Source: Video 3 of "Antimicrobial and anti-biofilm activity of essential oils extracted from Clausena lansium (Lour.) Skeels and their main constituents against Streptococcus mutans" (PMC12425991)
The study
The authors distil essential oils from the leaves (EOL), seeds (EOS) and peels (EOP) of the plant Clausena lansium, measure their main constituents, and test what the oils do to growth, biofilm formation and virulence-gene expression in S. mutans, a bacterium linked to dental caries.

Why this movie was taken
It is one of a set following wells of a 96-well plate with a live cell imager at 4x. This well is listed as S. mutans UA159 in BHI broth with 0.25 mg/mL EOL. Companion movies show medium without bacteria, untreated bacteria, and other oils and doses. Single greyscale view of one well; no stain or fluorescent marker is mentioned. The plate was kept at 37°C with 5% CO2 and imaged every 30 min for 48 h. The file has 71 frames, fewer than that schedule would give, so the exact time per frame is unsure. No clock is printed. Scale bar 2000 µm.

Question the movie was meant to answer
Does the appearance of the well bottom change over time when S. mutans is incubated with this dose of leaf oil, and if so when and where?

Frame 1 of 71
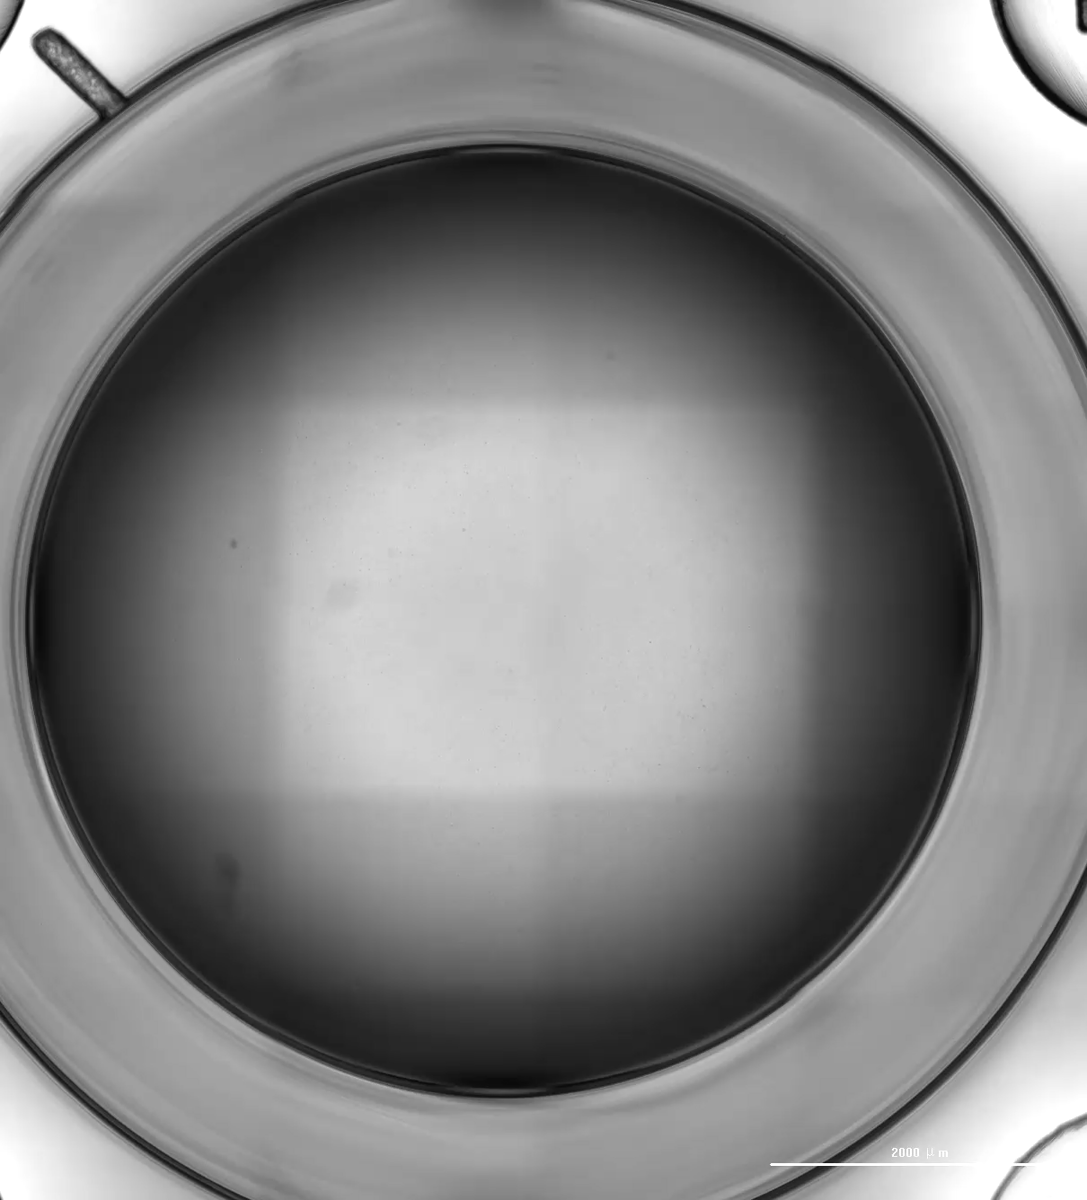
The well holds Streptococcus mutans UA159, a Gram-positive, chain-forming coccus, suspended in BHI broth with leaf oil. In other work, this species ferments sugars to lactic acid, attaches to surfaces through adhesins such as P1, and, when sucrose is present, uses secreted glucosyltransferases to build sticky glucans that hold a biofilm together. The background lists BHI with no added sucrose, so any film here may depend more on cell adhesion, chaining, settling and released DNA than on abundant glucan. Other leaf oils of this plant are rich in sesquiterpenes (PMC6479355), hydrophobic molecules that can enter bacterial membranes and disturb energy production. The experiment asks whether 0.25 mg/mL of this oil lets the bacteria multiply and cover the well bottom, delays them or stops them.

At the start, the bacteria have built no visible film or microcolonies: the floor is smooth, with only sparse, tiny specks. Single cocci, under 1 µm wide, cannot be resolved at 4x, so the inoculum could be present yet invisible. The untreated and cell-free wells lack these specks at the start and pass clearly more light, so the specks and slight dimness here come more likely from dispersed oil than from cells. The dark margin and brighter central rectangle come from uneven illumination and tile stitching, not from bacterial density.

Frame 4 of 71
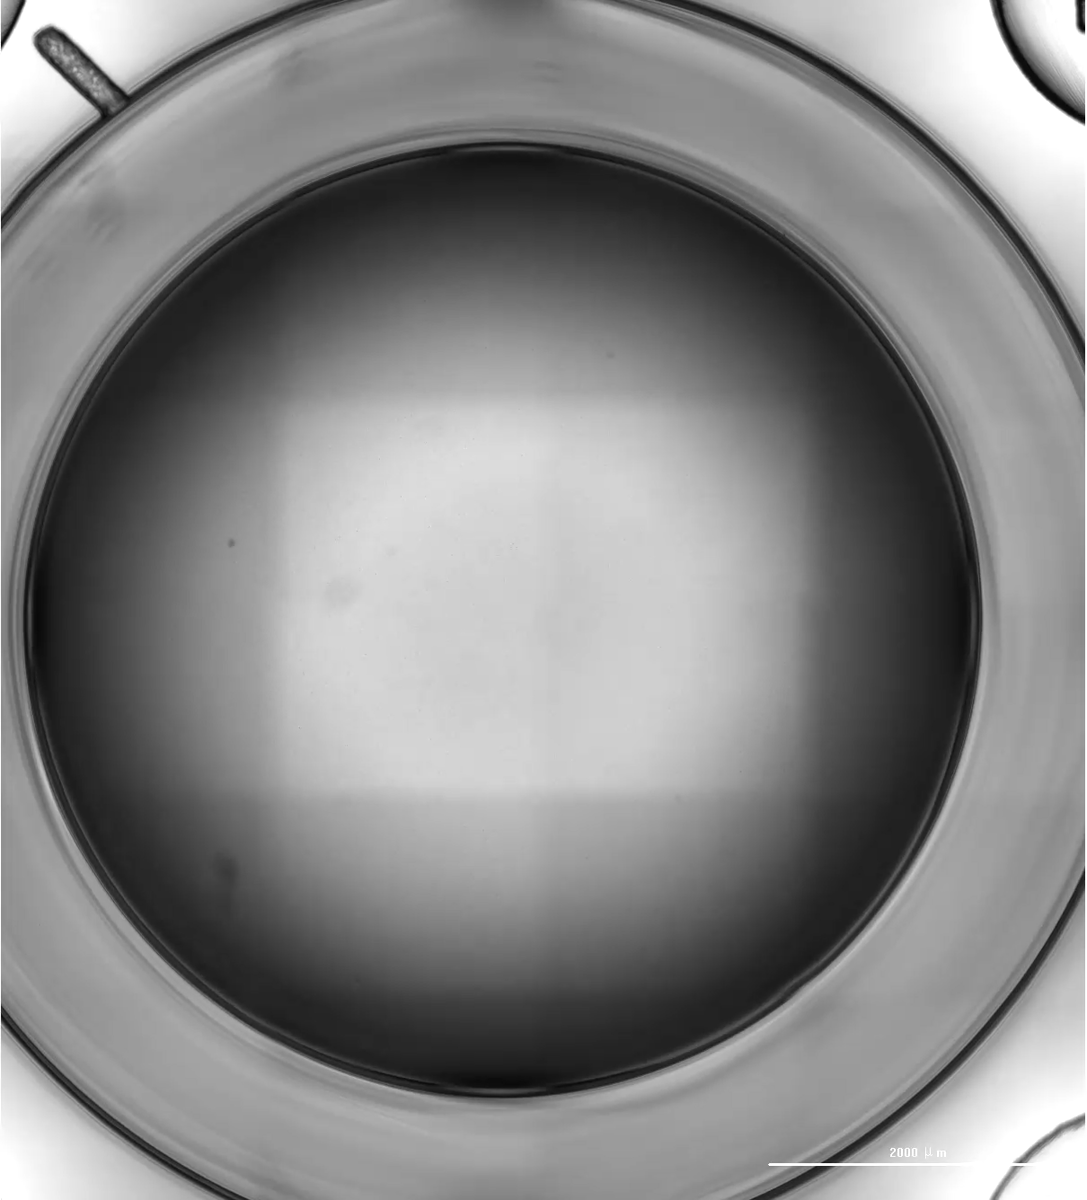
The bacteria have not yet built a visible film or any microcolonies, roughly 1.5 to 2 hours in if the frames are evenly spaced. Cells diluted into fresh broth usually pass through a lag while they remake ribosomes and enzymes, but the companion untreated well is already moving on: scattered dark specks, probably settled cell clumps, dot its floor by frames 3 to 4 and its broth is starting to dim. The treated bacteria are therefore beginning to fall behind, though so small a difference could still be a delay.

The one change runs against growth. About two-thirds of the fine specks seen on the central floor at the start have faded or gone. Oil droplets dispersing or floating up is the likeliest reason, since the oil-free wells started without such specks; a small focus shift may add to it. The loss is not evidence of killing. The few larger marks keep their place, which suggests debris or plate flaws rather than growing colonies.

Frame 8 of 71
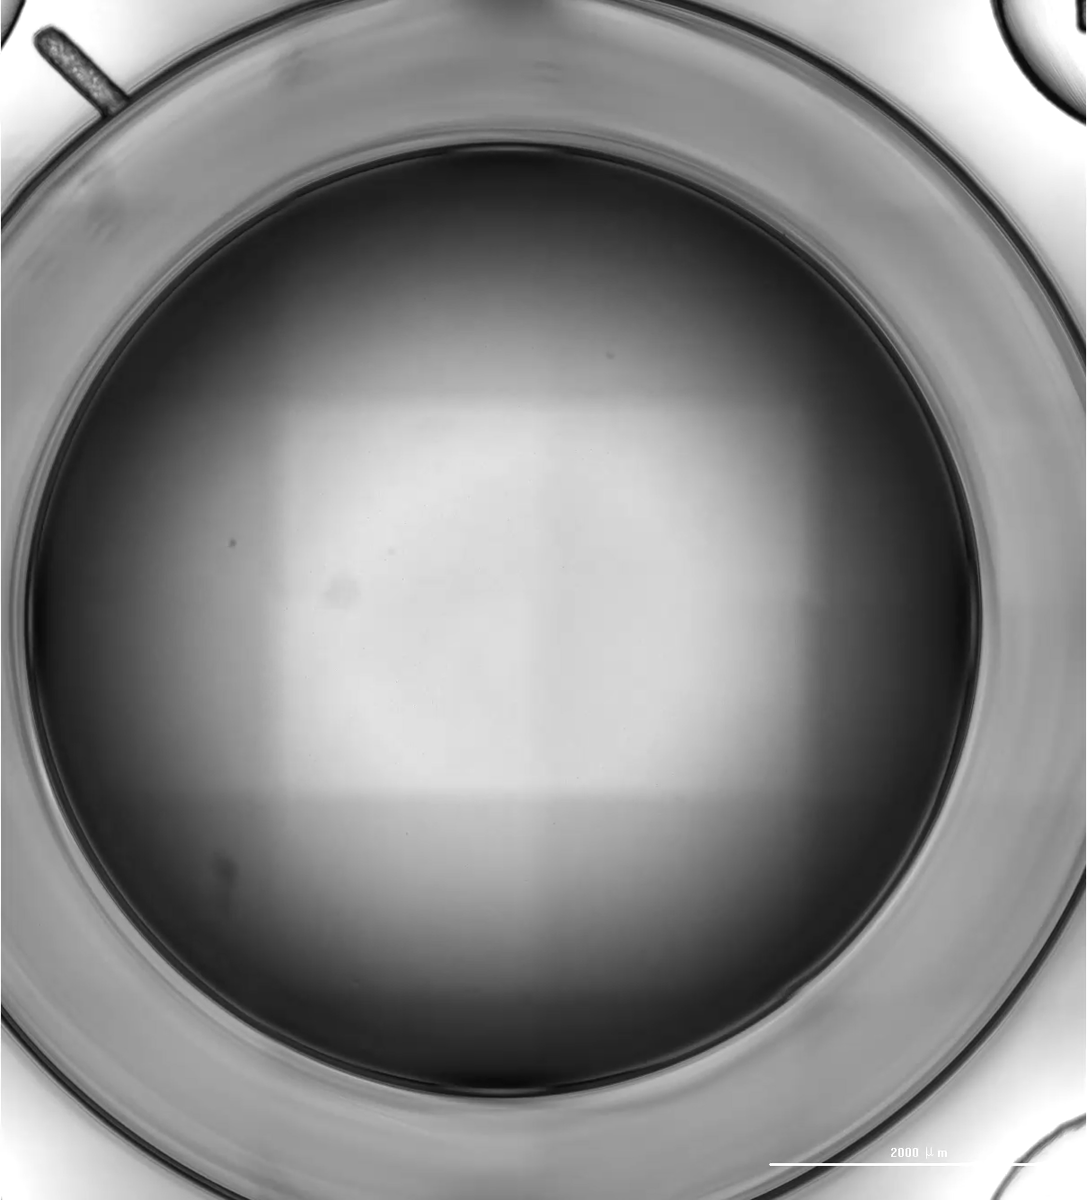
The bacteria still show no sign of colonising the floor, some 3.5 to 5 hours in depending on the true frame spacing. No microcolonies, film or granular texture appears, and the few faint specks that show up in one frame and are gone by the next are not holding on and growing as attached founder cells would. The lasting marks have not enlarged, which further supports debris or plate flaws.

The broth is not clouding; it is clearing. The central floor now passes about 7% more light than at the start, while the plastic around the well stays constant and cell-free broth barely changes, so the lamp is not the cause. Lost cells would not explain it either, because the untreated inoculum was too thin to dim its well at the start. The oil dispersion is probably clearing as droplets merge, rise, dissolve or evaporate, with a meniscus change as the alternative.

Untreated S. mutans has clouded its broth heavily by this frame, to about a quarter of its starting light. Ordinary lag therefore no longer explains the treated cells' quiet: they are at least strongly delayed.

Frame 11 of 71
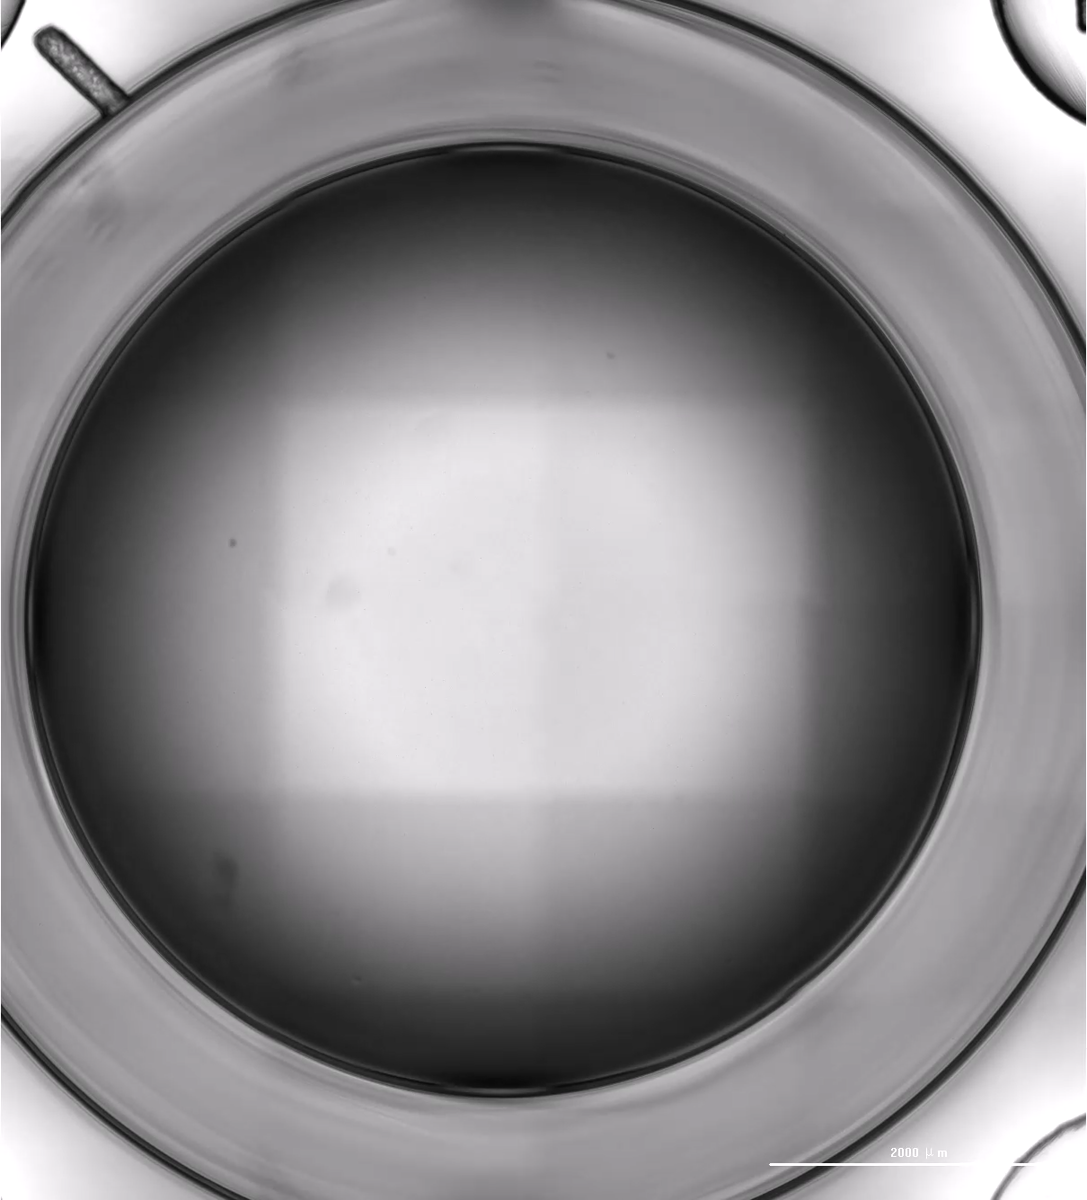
The bacteria still have not visibly colonised the floor or clouded the broth, now roughly 5 to 7 hours in. The floor stays smooth, the lasting marks have not enlarged, and the broth has cleared further, passing about 10% more light through the centre than at the start. The gain spreads across the floor, which fits a thinning oil dispersion better than a local loss of cells. One faint, blurred smudge shows near the centre only in the latest frame. It could be a drifting clump or oil droplet, or just image noise, and only if it persists and spreads would it count as a founding colony.

The untreated well is nearly dark by now, so an oil-imposed block is strongly favoured over normal lag, provided both wells received the same inoculum. If the oil's terpenoids are loosening the membrane, cells would probably be spending ATP on pumping out leaking protons instead of on growth, lengthening the lag without necessarily killing them. This movie cannot show that, and a small surviving fraction dividing unseen would look the same.

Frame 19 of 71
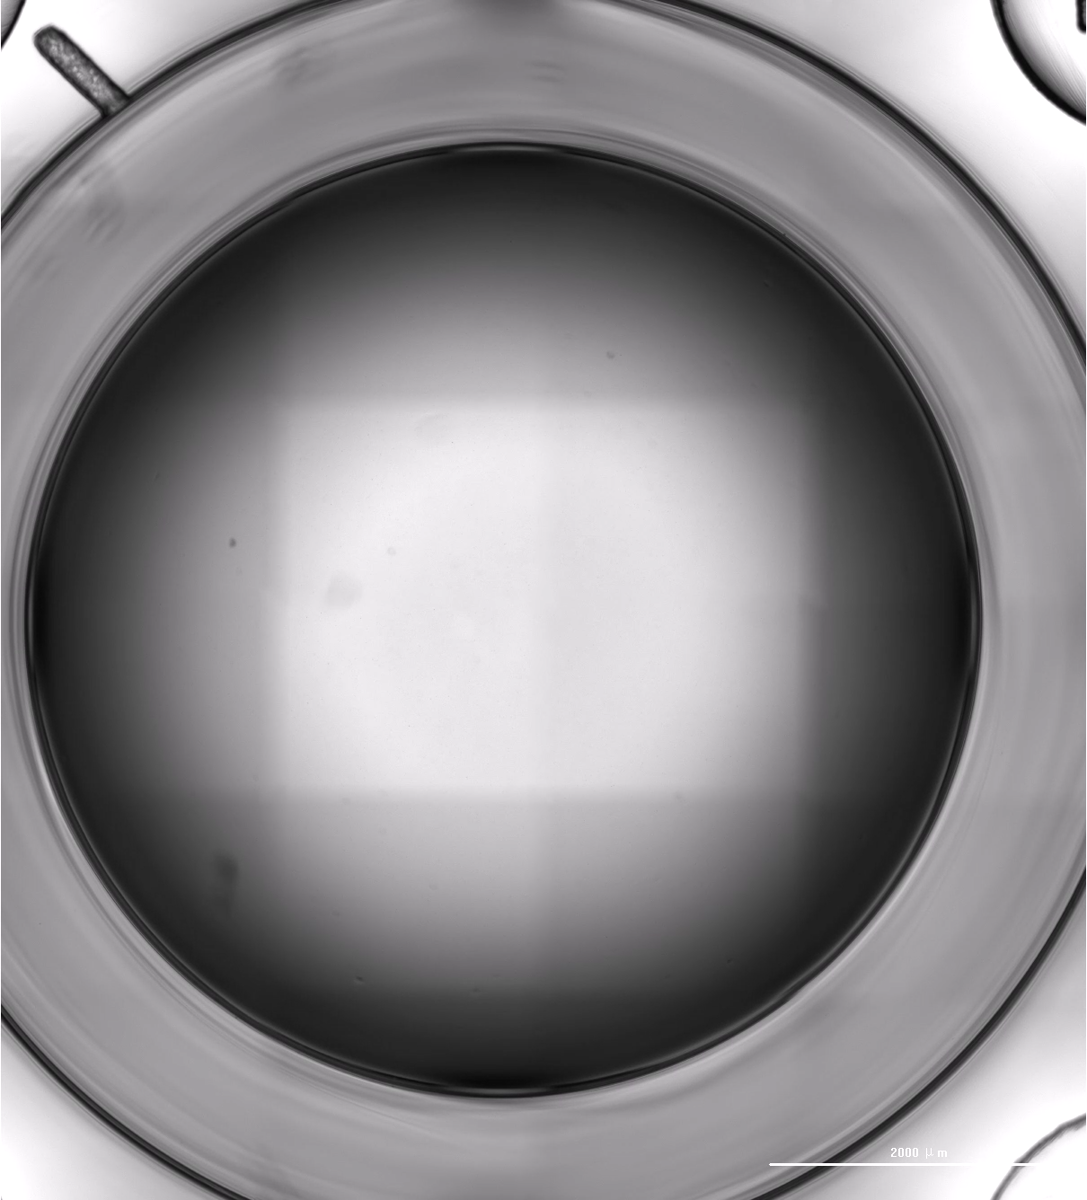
The bacteria still show no visible growth at roughly 9 to 12 hours: the floor carries no film or microcolonies, and the broth keeps slowly clearing, with the centre now about 13% brighter than at the start. The central smudge from the last note did not persist, so it was not a founding colony. A few tiny specks toward the edge of the floor are a little clearer now, but some long-standing marks have sharpened too, so a small focus change or the clearing broth explains this better than new attachment.

The silence now carries more weight. UA159 doubled in about 1.6 hours in BHI in other work (PMC6141683), and the companion untreated well is fully dark by this frame. An ordinary lag is no longer a tenable explanation. The oil is probably holding division back or has killed many cells, but the movie cannot separate these. Survivors could still regrow, particularly if volatile terpenoids evaporate and lower the dose.

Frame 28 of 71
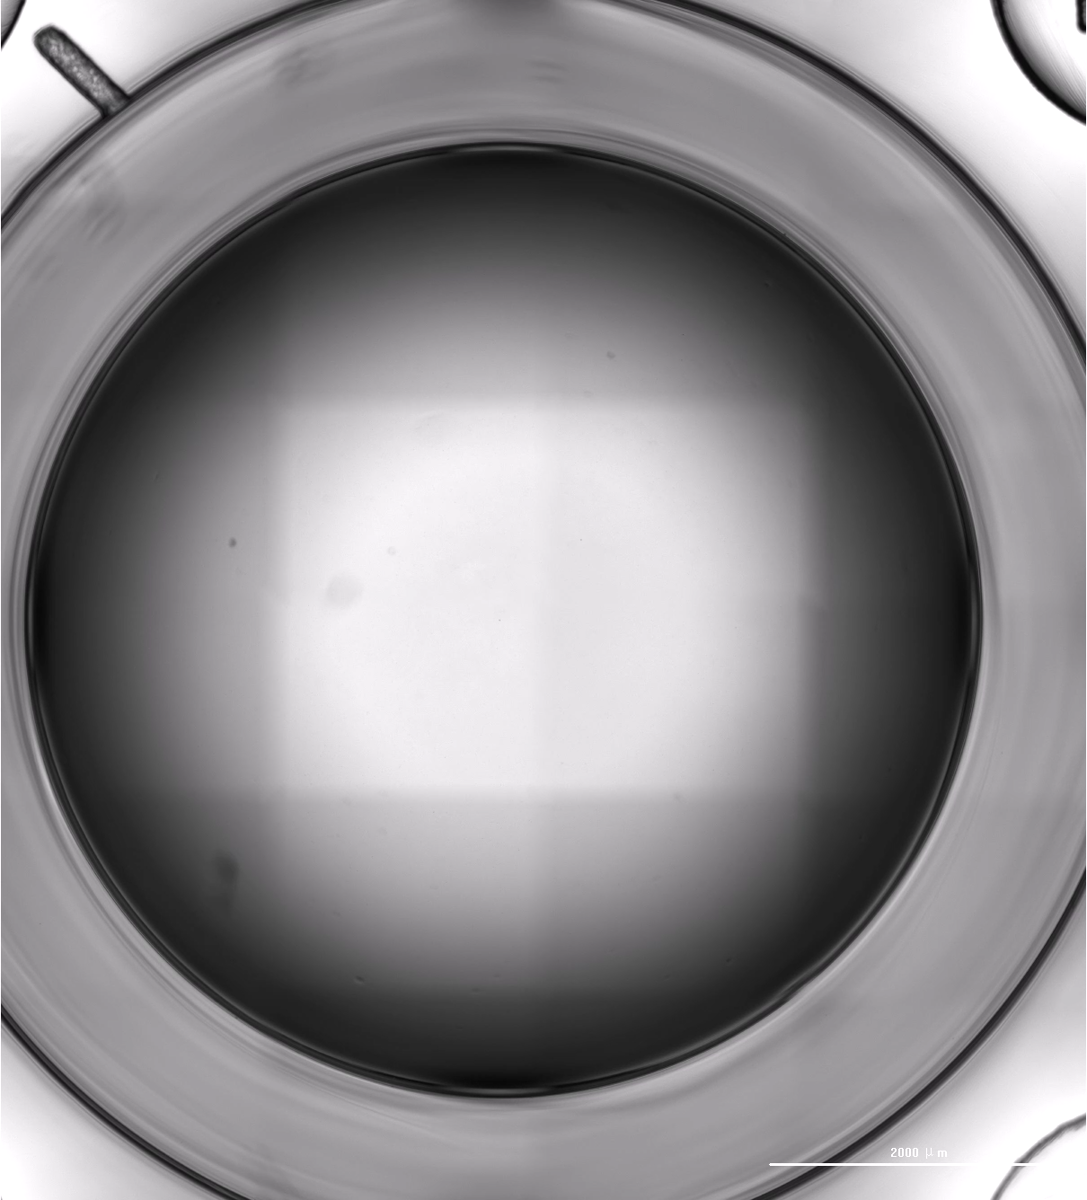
The bacteria still show no net growth that this movie can detect, at roughly 13 to 19 hours. The floor has gained no film, microcolonies or granular texture, and the broth has not dimmed. A few pinpoint specks and pale spots in the centre come and go between frames, so they are not attached founders, and the lasting marks have not enlarged.

At a one- to two-hour doubling time, this interval alone would allow about two to six more doublings, so slow, unseen growth is harder to sustain as an explanation, though not excluded. A dead inoculum is also unlikely, because the untreated well grew dark within the first several hours. The treated cells are probably held in stasis or mostly dead. Damaged membranes could leave survivors unable to maintain the proton gradient that supports nutrient uptake and acid tolerance, but that is a guess. Plating the well's contents onto oil-free agar would separate arrest from killing.

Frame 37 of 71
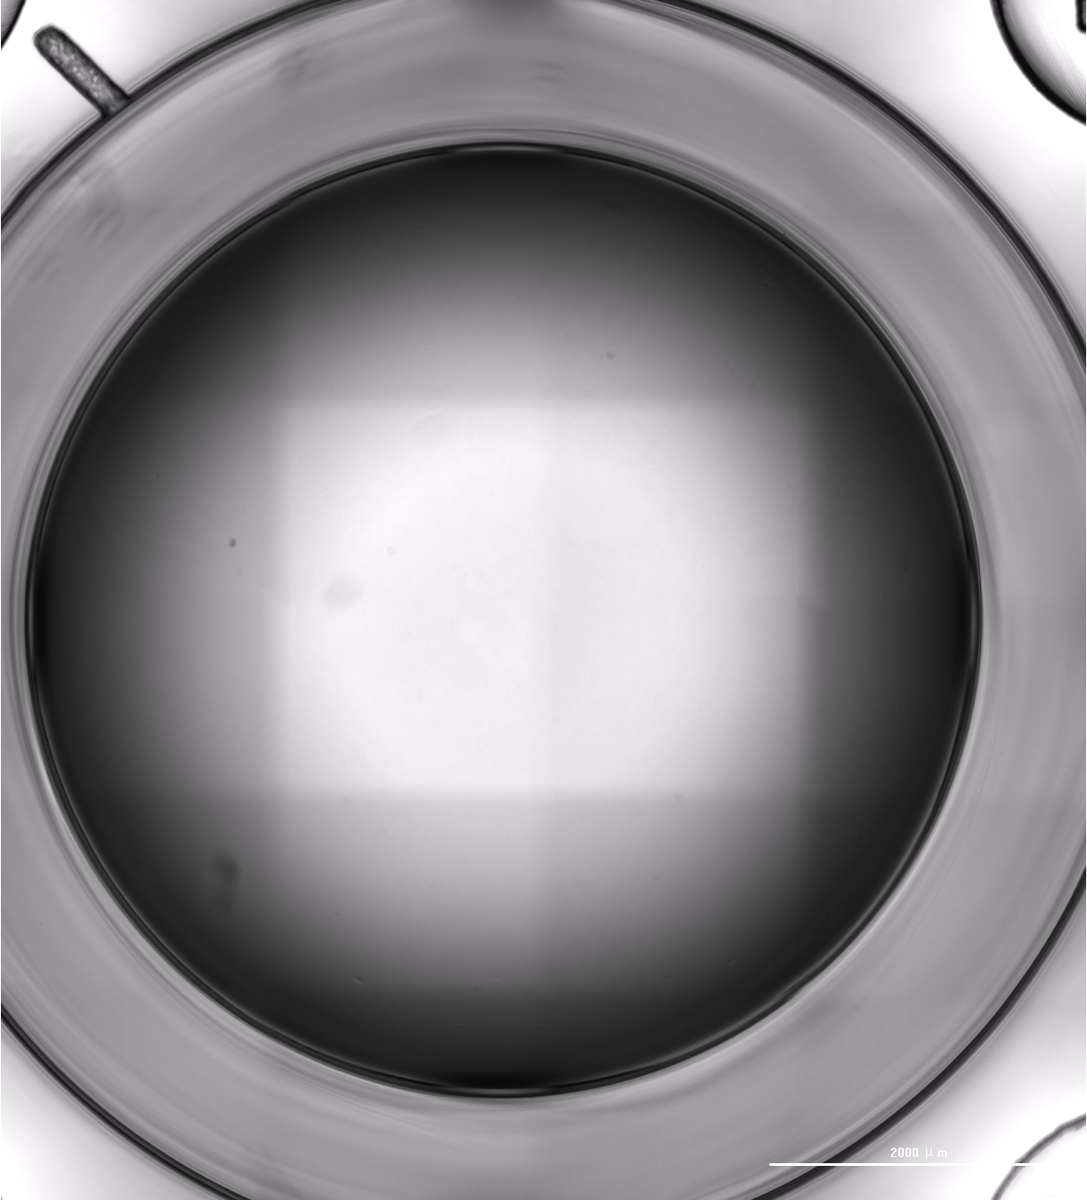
The bacteria remain without visible growth at roughly 18 to 25 hours. The floor is still smooth between the lasting marks, which have not enlarged, and the broth is no dimmer. The faint pinpoints and pale spots near the centre again fail to persist, so none marks a founding colony.

What this interval adds is the absence of any visible escape. If some survivors had recovered, by losing oil to evaporation or repairing their membranes, their descendants should eventually appear as settled chains, granular patches or a general haze, and none has emerged. That outcome is recognisable in the companion well at about a quarter of this dose, where a few compact, dark colonies are beginning to stand out at this frame. Here, either the oil's effect is lasting or too few cells survive to restart growth within this time. Intact but non-dividing cocci and dead ones would look alike, and lysis would also leave no trace at this scale. A thin film at the poorly lit margin could be missed, but dense growth throughout the well is unlikely.

